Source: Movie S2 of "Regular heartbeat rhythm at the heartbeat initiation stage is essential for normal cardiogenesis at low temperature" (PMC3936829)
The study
The authors incubate medaka (Oryzias latipes) embryos of different strains at 15°C or at about 26°C during chosen stages of development, then film the heart with a high-speed camera to compare heartbeat, chamber contraction and blood flow.

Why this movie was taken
It is part of the basic description of circulation in the inbred Hd-rR strain (southern Japanese group), and is paired with a movie of a control embryo at stage 34. It is a frontal view of one living Hd-rR embryo, stage 36 by the caption. The text implies that it was raised at 15°C from an early stage; the caption does not say so. Embryos were held in the chorion in methylcellulose and filmed through a stereomicroscope, with no fluorescent marker; colours are those of the ordinary colour image. Single panel, no labels, clock or scale bar. Captured at 300 frames/s; playback speed and temperature during filming (15 or 26°C) are not given, and many frames are duplicates.

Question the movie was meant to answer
How do the heart chambers move and how does blood move through the heart during each beat in this embryo?

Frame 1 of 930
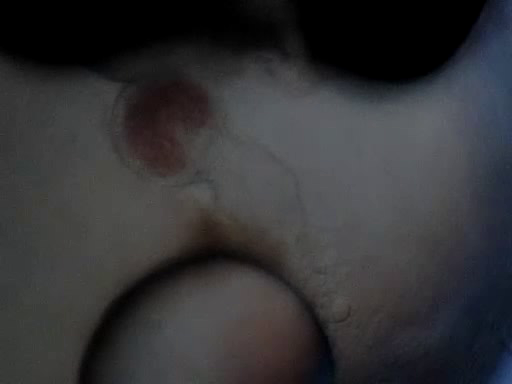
This is the looped heart of a living medaka embryo, seen from the front between the dark eyes and the yolk with its large oil droplet. In fish, venous blood returns over the yolk to the sinus venosus. The thin-walled atrium then pushes it through the atrioventricular canal into the thicker-walled ventricle, which ejects it through the bulbus arteriosus toward the gill arches. Each step depends on electrical activation spreading from the inflow end, with a delay at the canal, and on the canal and outflow resisting backflow. With no fluorescent label, haemoglobin in the red cells acts as the natural tracer, so the film can test whether chamber contraction and blood transfer stay in sequence in an embryo probably raised in the cold.

The ventricle now appears relaxed and well filled, near the end of its filling: a broad, C-shaped pool of red cells occupies a rounded chamber beneath a pale rim, probably the myocardial wall. The pool's notch opens toward the pale region between this chamber and the yolk, probably the atrium and inflow, so it may mark the entry from the canal or the inner curvature of the loop. That region holds few visible red cells, as expected after it has emptied. Chamber identity, and whether filling has finished, need the following frames to confirm.

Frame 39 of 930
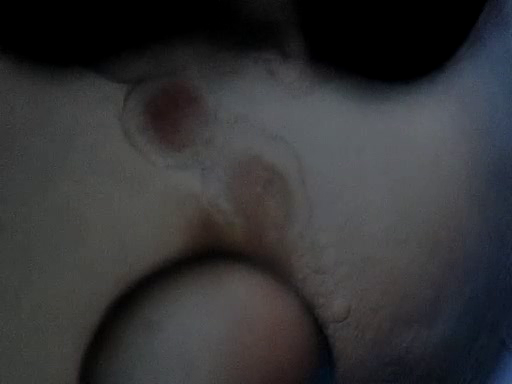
The ventricle is now in systole while the atrium behind it refills, which confirms the chamber identities suggested earlier. The ventricular myocardium draws inward and its pale wall looks thicker around a shrinking lumen. The blood pool loses its notch, rounds up on the head side and now keeps a little under half of its red-cell signal, so ejection is well under way but not complete. Blood is probably leaving through the outflow tract, which is not visible here.

The atrium stays pale through the first part of this contraction. From about frame 20, red cells enter from its yolk end and advance as a rounded front toward the canal, widening into a broad column. The canal region stays clear between the two pools, so this blood is venous return rather than backflow from the ventricle, and the canal is probably closed. Atrial relaxation and venous pressure probably drive the filling; in adult fish, ventricular ejection within the pericardium can also help draw blood in.

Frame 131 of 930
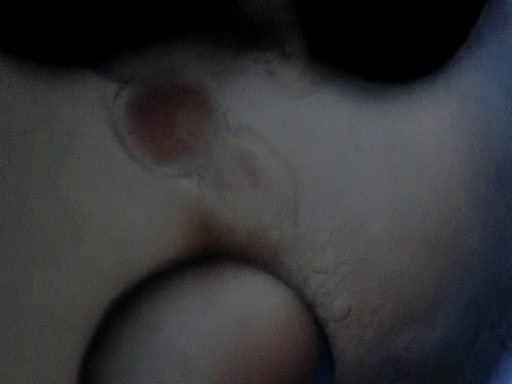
The heart completes ventricular ejection, then the atrium loads the ventricle for the next beat. The ventricle keeps shrinking to a faint central patch of red cells by about frame 70, while the atrial pool broadens and then stays full. The atrium is thus a reservoir, holding venous blood while the ventricle contracts.

The ventricular pool then regains about a tenth of its full red-cell signal by frame 103 and lengthens toward the canal. This is probably early relaxation with some passive inflow, although a little return from the unseen outflow cannot be excluded.

The next beat then starts upstream. Blood seen through the oil droplet, probably in the venous inflow or a hidden inflow end of the atrium, clears between about frames 104 and 115, while red cells gather at the canal end of the atrium. The visible atrium then loses nearly all its red cells, half of them by frame 127, leaving a thin streak near the canal as the ventricle rounds out into a large, dense pool. Atrial contraction probably drives this through an open canal, in much less time than ejection took. The order of atrial emptying before ventricular ejection is preserved; the unknown playback speed prevents a rate estimate.

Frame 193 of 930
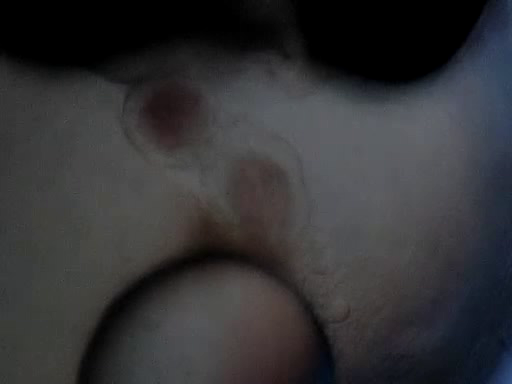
The heart passes from filling into its next ventricular contraction, repeating the sequence seen in the first beat. The atrium gives up its last streak of red cells and stays pale, while the ventricle holds a large pool of nearly constant size. This pause probably reflects the atrioventricular conduction delay plus the time the myocardium needs to build pressure.

During the pause the pool becomes C-shaped again, with its notch facing the canal. Because the notch forms anew after filling, it is not simply the fixed inner curvature of the loop; it more probably marks canal cushion tissue, or cell-poor plasma entering last.

The ventricle then contracts: the notch closes, and the pool rounds up and shrinks toward the head side. Only after this shrinkage begins does venous blood enter the atrium from its yolk end, first as a faint front, then as a broad column. A clear gap at the canal and no visible red-cell return to the atrium suggest that the canal is holding against ventricular pressure.

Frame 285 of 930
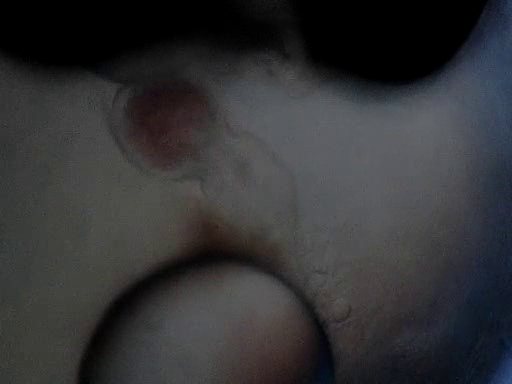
The heart completes a second full cycle, and again the beat starts at the inflow. The ventricle first finishes ejecting: its whole outline narrows and its blood pool fades to a small patch, while the atrium stays packed with venous blood. The ventricular pool then regains about a tenth of its full red-cell signal before the atrium visibly empties, as in the previous beat. This small early gain therefore recurs, probably as relaxation admits a little blood, though return from the unseen outflow is still possible.

The blood seen through the oil droplet next clears, half of it by frame 259. The atrium's yolk end pales about 14 frames later, while red cells become denser toward the canal, and the atrium as a whole is half empty by frame 278. Contraction thus probably spreads from the inflow and pushes blood forward; in zebrafish, pacemaker cells ring the junction of sinus venosus and atrium (PMC3473062). Almost all the blood then leaves the atrium, except a faint remnant near the canal, and the ventricle swells with red cells. The droplet region stays pale through this stroke, so large reflux into the veins is unlikely. The matching filled state came roughly 150 movie frames earlier.

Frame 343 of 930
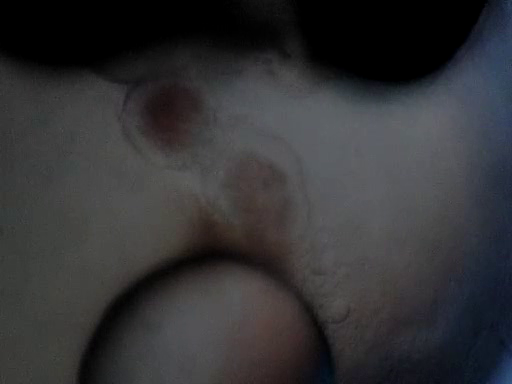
The heart enters its third ventricular contraction in the same order as before. The atrium first loses the last red cells beside the canal, then stays pale while the full ventricle hardly changes in size, consistent with conduction delay and early pressure build-up.

During this pause the notch facing the canal deepens, even though the atrium already looks clear of red cells. It could be a late entry of cell-poor plasma or cushion tissue bulging in as the canal closes; the film cannot separate them.

The ventricular myocardium then contracts: the notch fills in, the outer wall draws inward and the blood pool becomes small and round. Venous blood enters the atrium only once this is under way, first as streaks at the yolk end, then quickly as a broad, round-fronted column. Atrial relaxation probably admits it, perhaps helped by ventricular shortening. The clear gap at the canal again argues against visible backflow. A comparable state came about 150 movie frames earlier, suggesting a regular rhythm.

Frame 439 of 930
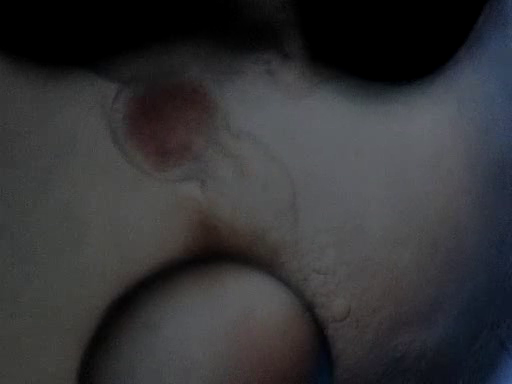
The heart completes its third cycle: the ventricle ejects, begins to refill, and then receives the atrial load. During late ejection the ventricular wall folds into a narrow band around a faint trace of red cells, so this chamber empties most of its visible blood. The atrium reaches its full size before ejection ends and then simply holds its blood, as a reservoir should with the canal closed.

A little blood reappears in the ventricle while the atrium still looks full, the third such early gain, which favours a regular feature of relaxation, though its source is unresolved. The atrium then pales at its yolk end while its red cells gather toward the canal, again supporting contraction spreading from the inflow. Atrial emptying follows abruptly, leaving only a faint streak, and the ventricle swells. The outline around the atrium shrinks much less than its blood pool, so it may be pericardium or out-of-plane wall; atrial emptying is therefore read mainly from red cells.

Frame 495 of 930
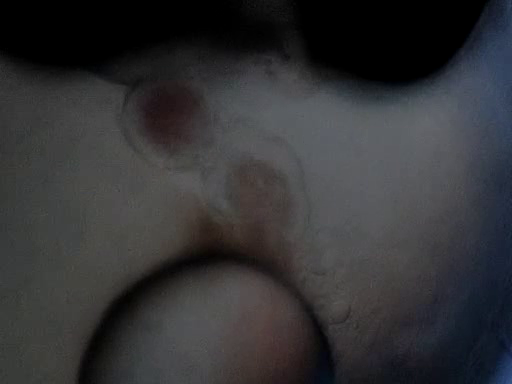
The heart passes through the pause after atrial emptying and into its fourth ventricular contraction. The ventricle keeps a nearly constant, notched blood pool for roughly 30 movie frames, about a fifth of the approximately 150-frame cycle. If playback is uniform, this fraction does not depend on playback speed. It probably combines slow conduction through the canal with the onset of ventricular tension.

The notch forms quickly, persists through the pause, then fills with red cells as the ventricle begins to round up. Rising pressure could be pushing cushion tissue back toward the atrium or mixing cell-rich blood into plasma, so its identity stays open. The ventricular wall then moves inward around a smaller, still dense pool, so ejection is under way but incomplete.

The atrium admits its first faint red cells only after rounding begins, then fills quickly toward the canal. The clear gap between the pools again gives no sign of backflow, so phase order and timing remain regular.

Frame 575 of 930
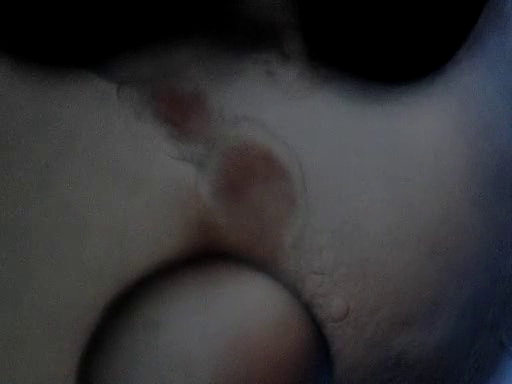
The heart finishes its fourth ejection, starts refilling the ventricle and has now begun atrial systole. The ventricular blood pool fades to its faintest around frame 535 as the wall folds inward. The atrium fills to nearly full size by about frame 522, before ejection ends, and then holds its blood.

The ventricle stays nearly empty to about frame 548, then regains red cells slowly: about a tenth of its full signal by frame 560 and about a fifth by frame 575. The first half of this fourth early gain comes while atrium and inflow still look full, which fits ventricular relaxation, though no stream is visible at the canal and return from the outflow remains possible. The second half overlaps the start of the next beat, so it may already be the first blood pushed on by the atrium.

That beat again begins upstream. Blood seen through the oil droplet clears between about frames 561 and 572. The atrium's yolk end then pales while red cells crowd toward the canal, where the pool becomes denser than during the long holding phase. This supports contraction that spreads from the inflow and carries blood forward. The atrium's main emptying has yet to come.

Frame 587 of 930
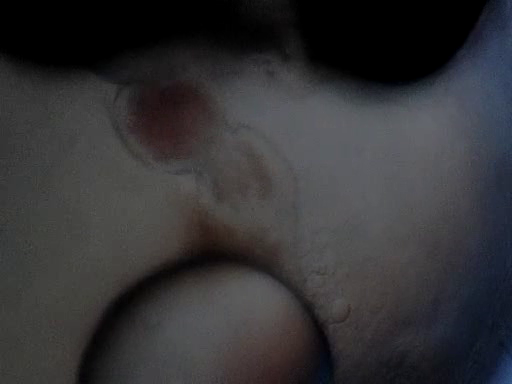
The atrium now delivers its main stroke, and the ventricle takes up the blood as it empties. Atrial red cells clear first from the yolk end, leaving a rounded pool against the canal by about frame 581. That pool then shrinks and pales to a faint remnant, as expected if contraction sweeps from the inflow and squeezes blood ahead of it.

Over the same 12 movie frames, the ventricle swells from a small oval into a large, dense, round pool, and its wall is pushed outward and smoothed. Its red-cell signal rises from about a fifth to over three quarters of its maximum. This matched loss and gain supports forward transfer through an open canal, although the crossing stream itself is not resolved. The inflow region seen through the oil droplet stays pale throughout, so blood is not visibly thrown back into it. The already relaxed ventricle probably offers little resistance, so this transfer takes under a tenth of the cycle, far less than ejection. Most of the visible ventricular filling therefore comes from atrial contraction, with the slower early gain only a start; adult zebrafish likewise fill the ventricle mainly during atrial systole (PMC5278526). The notch seen in earlier pauses has not yet formed.

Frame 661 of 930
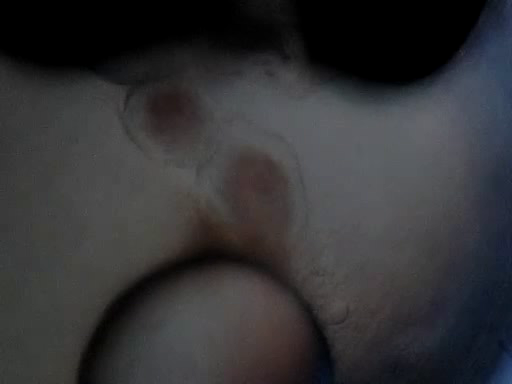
The heart passes through its post-atrial pause and into its fifth ventricular contraction, with the order unchanged. The atrium clears its last red cells by about frame 595 and stays pale, while the ventricle holds a full pool. The canal-facing notch appears as the atrial remnant disappears, is still sharp at frame 617 and has filled by about frame 631, when the pool has already begun to shrink. Its filling therefore belongs to early contraction. Late plasma followed by mixing, or canal tissue displaced by rising pressure, would both fit; the red-cell front moves toward the canal but stops on the ventricular side.

Meanwhile the inflow reloads. Blood returns to the region seen through the oil droplet from about frame 596, some 35 frames before any reaches the visible atrium, so venous blood is already waiting upstream while the atrium is pale.

The ventricle then ejects gradually, its blood pool shrinking more than its outer outline, as expected if the myocardium thickens around a narrowing lumen, though cell-poor plasma could contribute. Faint red cells reach the atrium's yolk end by about frame 631, and the atrium is half full by frame 652. It fills fairly steadily, probably as it relaxes and admits the waiting venous blood. The clear gap at the canal again shows no backflow.

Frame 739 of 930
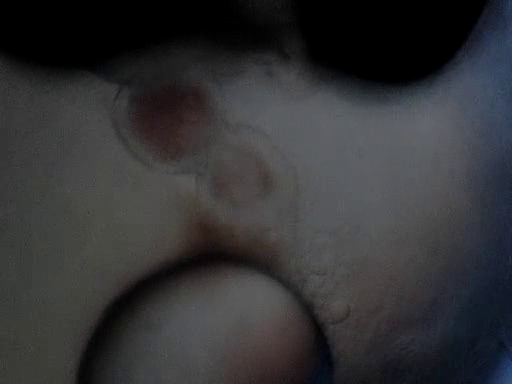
The heart completes its fifth cycle: the ventricle finishes ejecting, relaxes, and then receives the atrial stroke. The ventricular wall folds inward around a blood pool that is faintest near frame 700, while the atrium, nearly full by frame 674, simply holds its venous blood. By frame 713 the ventricle has regained some red cells before the atrium visibly empties, so this fifth early gain again fits relaxation, with its source still unresolved.

By frame 726 the atrium has paled at its yolk end and packed its red cells densely against the canal, as expected if contraction spreads from the inflow. Within 13 movie frames it then loses most of them, and the ventricle rounds out into a large, dense pool. A thin contour now closely surrounds the atrial remnant, well inside the outer outline. It is probably the contracted atrial wall, which would favour pericardium for the outer one. The matching transfer came about 150 frames earlier, so the rhythm remains regular.

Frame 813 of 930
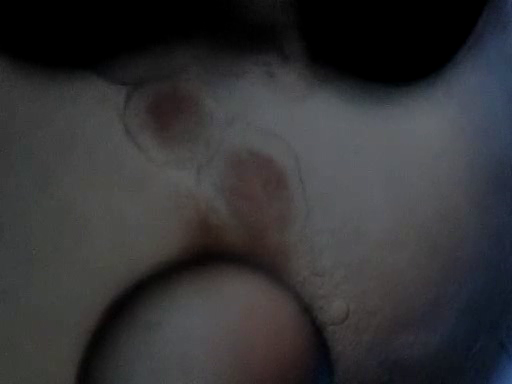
The heart completes its fifth atrial stroke, pauses, and moves into its sixth ventricular contraction. By frame 751 the atrium has lost its remaining red cells, and the ventricle has taken up the last of the load. Its notched pool then hardly changes to frame 764, consistent with conduction delay and early tension. During this pause blood returns to the inflow region seen through the oil droplet, half of it by frame 762, while the atrium is still pale.

By frame 776 the notch is filling in and the pool is rounding up, so ventricular contraction again begins before visible atrial refilling. The ventricle then narrows its lumen within a widening pale rim, as expected of thickening myocardium.

Faint red cells enter the atrium at its yolk end by about frame 785 and form a broad column by frame 801. The column rises from the edge of the oil droplet, where the returning blood was first seen, which supports venous filling. The brownish patch beside it hardly changes over the beat, so it is not a good gauge of venous volume. The canal gap stays clear, with no visible backflow. This state again recurs after about 150 frames.

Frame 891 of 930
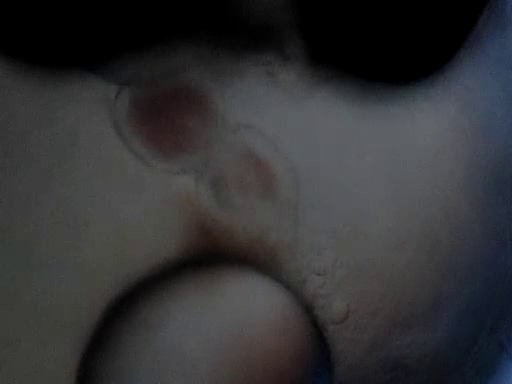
The heart completes its sixth cycle, ending at almost the same phase as about 150 frames earlier, so sequence and rhythm have held throughout. The ventricle ejects until its red cells are faintest near frames 828-845, with its wall folded inward. Meanwhile the atrium, broadly filled by frame 826, holds its venous blood.

The ventricle then regains a little under a tenth of its full red-cell signal by frame 865, before the atrium visibly empties. Its wall is still crumpled, so this early gain probably enters a relaxing, slack chamber at low pressure; the source remains unresolved.

The inflow region seen through the oil droplet then clears, half of it by frame 870 and nearly all by frame 876. By frame 878 the atrium has paled at its yolk end and concentrated its red cells toward the canal. Within 13 more frames it loses most of them, and the ventricle becomes large and dense with a smooth, rounded wall. Atrial contraction thus probably provides the stretch that unfolds the ventricle. The droplet region stays pale during this stroke, which argues against large reflux but cannot exclude a little.

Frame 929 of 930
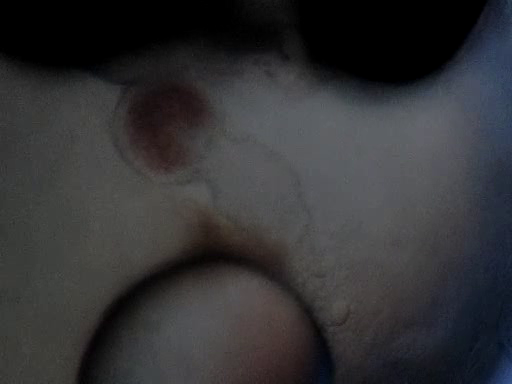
The heart finishes its sixth atrial stroke, passes through its pause and ends the film as the next ventricular contraction begins. The atrium loses its remaining red cells by frame 897, then stays pale to frame 929. The ventricle keeps a large, dense pool to about frame 916. By frame 929 the pool has shrunk by about a tenth, so tension has probably started to move blood.

The canal-facing notch starts as a shallow dent around frames 893-897, as the last red cells leave the atrium, and is deep by frame 911. It thus deepens without further visible red-cell delivery; late plasma or inward-bulging cushion tissue remain possible. It is already becoming shallower by frame 929, as in earlier contractions.

The inflow region seen through the oil droplet reloads from about frame 898, so venous blood gathers upstream while the atrium is still pale. The folds around the atrium disappear and its outline becomes smoother, moving slightly yolkward before red cells arrive. This may be early atrial relaxation, although pericardial movement could look similar. The ventricle passed the notched, full state of the opening frame around frame 915, six cycles later, supporting a steady rhythm with one ventricular beat per atrial beat.

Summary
The medaka heart works as two pumps in series: the atrium collects venous blood and loads the ventricle, which ejects it toward the gills. Haemoglobin in red cells traces this without a label. The film covers just over six cycles of about 152 frames each (151-153), from a notched, filled ventricle (frame 1) past the same state near frame 915 to the start of the next contraction (frame 929).

In each cycle the ventricle contracts around a shrinking lumen, while venous blood enters the atrium from its yolk end (frame 495). The atrium then holds this blood until ejection ends (faintest ventricular pool near frames 535, 700 and 828-845). The ventricle regains up to about a fifth of its full red-cell signal before the main atrial stroke. Blood seen through the oil droplet, probably in the venous inflow, clears first (561-572). About 14 frames later the yolk end of the atrium is half clear, and most of the atrial load passes to the ventricle within about 12 frames (575-587, 726-739). A pause of roughly 30 frames follows, probably conduction delay plus early tension, while the inflow reloads (from 596). Order and rhythm did not visibly change, with one ventricular beat per atrial beat.

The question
The movie answers the question partly. Order is clear: the inflow clears, the atrium empties as the ventricle fills (575-587), the ventricle holds its load (587-612), then ejects while the atrium refills (495, 636-661). The clear canal gap during ejection gives no sign of backflow into the atrium, and the pale inflow during atrial systole argues against large venous reflux. However, the stream through the canal is not resolved, the outflow tract is hidden, and small backflows could be missed; flow measurements in other medaka embryos found brief retrograde flow at the canal at 8 and 13 days (PMC11346936). Unknown playback speed and filming temperature prevent a heart rate. The paired control shows the same chamber order, but it is one embryo at stage 34, so the pair cannot measure an effect of cold.

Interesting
1. The ventricle regains red cells before the atrium visibly empties (about frames 548-575, 846-878). About half of the gain precedes clearing of the inflow and could be passive filling or return from the outflow; the rest overlaps the start of the next beat. The gain recurs in all six cycles; its source is uncertain. Tracking labelled red cells at the canal and outflow would separate these.

2. A canal-facing notch forms in the ventricular pool as the atrium clears, and fills as contraction begins (593-631, 893-929). It could be late, cell-poor plasma or cushion tissue moving in as the canal closes. Its recurrence is certain and its identity open. Fast light-sheet imaging with endocardial and plasma labels would tell.

3. Emptying runs from the inflow region to the yolk end of the atrium to the canal in every beat (561-587, 870-891). Contraction probably spreads from an inflow pacemaker, with fair confidence, but blood displacement is indirect evidence and the droplet distorts what lies behind it. The first step may be a hidden inflow end of the atrium rather than the sinus venosus. Calcium or voltage imaging could map activation and also measure the canal delay, at 15 and 26°C.

